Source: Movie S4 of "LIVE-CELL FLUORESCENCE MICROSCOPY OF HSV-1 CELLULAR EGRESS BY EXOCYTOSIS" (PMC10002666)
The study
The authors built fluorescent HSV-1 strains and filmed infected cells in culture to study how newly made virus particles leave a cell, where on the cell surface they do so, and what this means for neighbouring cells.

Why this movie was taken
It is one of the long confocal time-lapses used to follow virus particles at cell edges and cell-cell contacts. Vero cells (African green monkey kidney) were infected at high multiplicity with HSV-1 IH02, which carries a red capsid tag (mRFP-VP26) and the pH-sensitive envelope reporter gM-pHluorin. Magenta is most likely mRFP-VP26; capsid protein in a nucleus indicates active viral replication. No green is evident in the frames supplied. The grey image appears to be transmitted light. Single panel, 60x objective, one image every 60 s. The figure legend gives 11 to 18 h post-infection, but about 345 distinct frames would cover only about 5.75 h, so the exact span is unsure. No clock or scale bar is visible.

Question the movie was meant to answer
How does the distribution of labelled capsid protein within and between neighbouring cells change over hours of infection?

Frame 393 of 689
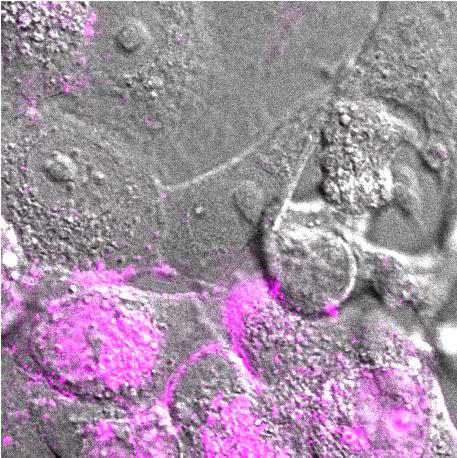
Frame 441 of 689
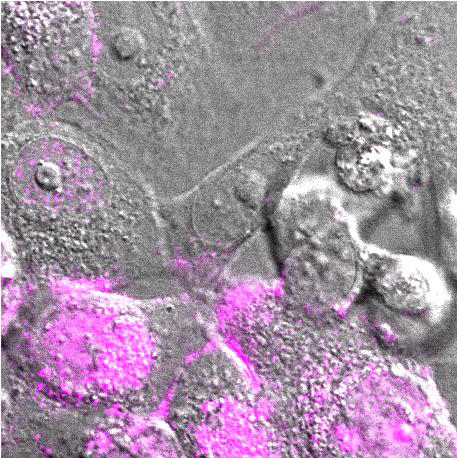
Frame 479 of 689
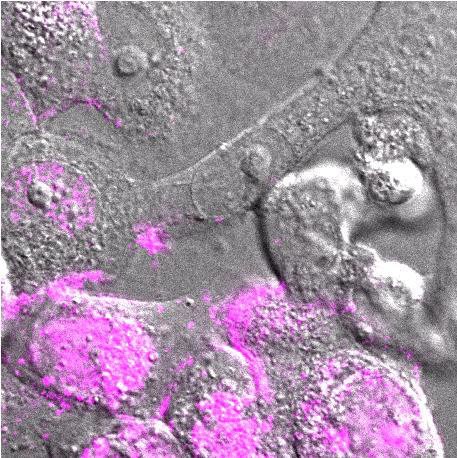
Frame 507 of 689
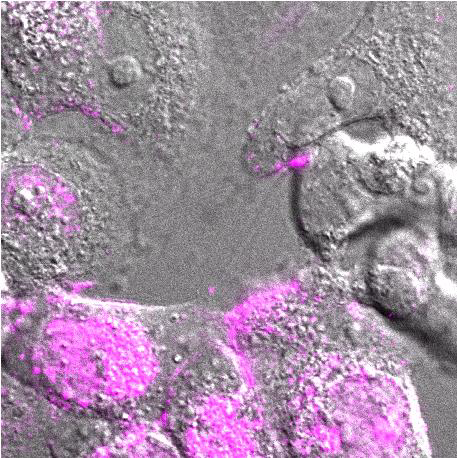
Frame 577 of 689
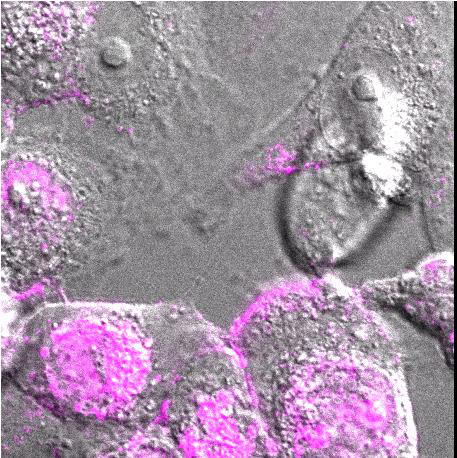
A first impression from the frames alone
A contracting neighbour strips a capsid cluster off an infected-cell contact and carries it away in one recoil. Seen: VP26 puncta fan over the middle cell's lower edge (433-441) and condense into one patch trailing fibres to the infected cell (453-479). The patch crosses the opening gap with the middle cell (492), then lies at that cell's tip after the snap (507) and shears into a beaded streak (512-577). Established: HSV-1 virions collect at adherent corners and contacts. Inference: rupture of a cell contact moves a bulk package of particles to a neighbour, a mechanical route distinct from diffusion or single-virion transfer across a junction. The patch could be surface virions, a torn infected-cell fragment or internalised material.

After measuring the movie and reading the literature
Retreating cell carries off a virus-particle cluster
In one event, a cluster of labelled herpes capsids left an infected-cell contact as a neighbour's edge withdrew, and tens of minutes later jumped with that neighbour when it snapped back; the authors already show this transfer, but describe it as a projection from the infected cell.

What cannot be tested comes first. This is one event in one movie, with one focal plane and no membrane or surface label. Whether contraction is the cause, and whether the particles lie on, in or under the receiving cell, are open.

The event itself is clear. From 333 to 421 the infected cell's capsid-rich wedge draws back from the contact, and signal there falls fourfold, leaving a faint fan and puncta at the neighbour's lower edge. From 437 this deposit brightens into a patch; from 447 the neighbour's edge withdraws and the patch moves up with it. Labelled fibres stretch back to the infected cells and break: the patch is first separate at 461 and clear by about 480.

The recoil comes later. Between 499 and 501 the patch moves about 110 pixels, roughly 16 um, and the receiving cell's nucleolus moves about as far the same way, while other cells shift less than 3 pixels. The patch then lengthens into a streak and becomes beaded. The first reader's single 'strip and carry' is therefore two steps, 20 to 40 frames apart.

Several measurements count against a simple pulling story. Brightening begins slightly before the edge moves. Fibres join the patch to the infected cells beforehand. Only one of three deposits on the separating front was carried away. The donor wedge shows no matching loss. After recoil the patch lies on the border with a rounded cell, which might hold part of it. I give about 90% to displacement with the receiving cell at recoil, but only about 55% to edge withdrawal as the main cause of the earlier release.

The source paper reports the transfer and arrows this patch in Figure 9B, as a thin projection delivering a bolus to an uninfected cell; the journal version repeats it. Left as new is a mechanical reading, n=1. Breakage of virus-bearing retraction fibres is known for HSV-2 migrasomes.

Infection by the patch is also not established. The receiving nucleus turns VP26-positive at 625-627, but the left neighbour did so at 411, before the patch formed, and the receiving cell already carried puncta; an upper-left cell stayed negative.

None of three other movies repeats the event; media-3 shows stable contacts, and media-1 and media-2 cannot test it. Next: two membrane colours, a surface glycoprotein label and depth series over many separating contacts.

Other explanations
(a) Authors' account, a donor projection delivers the bolus: about 25% as main driver. For: streaks and fibres link donor and patch at 329-459 and brightening slightly precedes edge withdrawal. Against: upward reach of the magenta does not advance from 389 to 451 (rows 227-243) and rises only with the edge.
(b) The donor's own retreat (333-421) leaves the deposit behind and the recipient merely collects it: about 15% as main driver; compatible with the kept claim. For: wedge signal falls fourfold in the contact box.
(c) Torn infected-cell membrane or retraction fibre carries the capsids: about 40% that membrane is included; compatible with any of these. Untested.
(d) Cluster in another plane coming into focus: about 5%. For: the early fan is blurred. It cannot explain the 110-px jump with the cell.
(e) Patch ends on the dark rounded cell instead of, or as well as, the middle cell: about 15% after recoil; the patch lies on their border.
(f) VP26 made by the recipient (under 1%): nucleus negative until 625. Drift or splice (under 1%): checks.

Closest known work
Nearest: PMC10002666 (opened), same movie and same transfer. Left as new: only that release and recoil are two steps and that the receiving cell moves, n=1. PMC10883806 (opened by passages): journal version, same statement.
PMC12510583 (opened by passages): review; HSV-2 virions in migrasomes freed by breakage of retraction fibres. Same: bulk transfer tied to cell retreat. Differs: donor retreat, isolated vesicles, marker-defined.
PMC3185721 (opened by passages): HIV nanotubes left as cells separate, virus on filopodia. Same geometry; different virus and cells.
PMC5425256 (abstract only): vaccinia-driven ROCK contraction; no cluster carriage in abstract.
PMC10653870 (abstract only): metapneumovirus intercellular extensions; no recoil in abstract.

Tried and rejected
Edge-leads-patch test: did not support edge first; brightening begins slightly earlier. Donor loss test: wedge box fluctuates 293k-391k with no matching drop, so it gives no proof of transfer. Generality test: only 1 of 3 deposits on the separating front was carried. First tracker lost the patch after the jump and was re-seeded. Drift, repeats and splices rejected. Nuclear trace has one spike near 500 where the interpolated disc crosses the patch; excluded by the four-frame rule. Fate after about 590 not quantified because debris covers the patch.

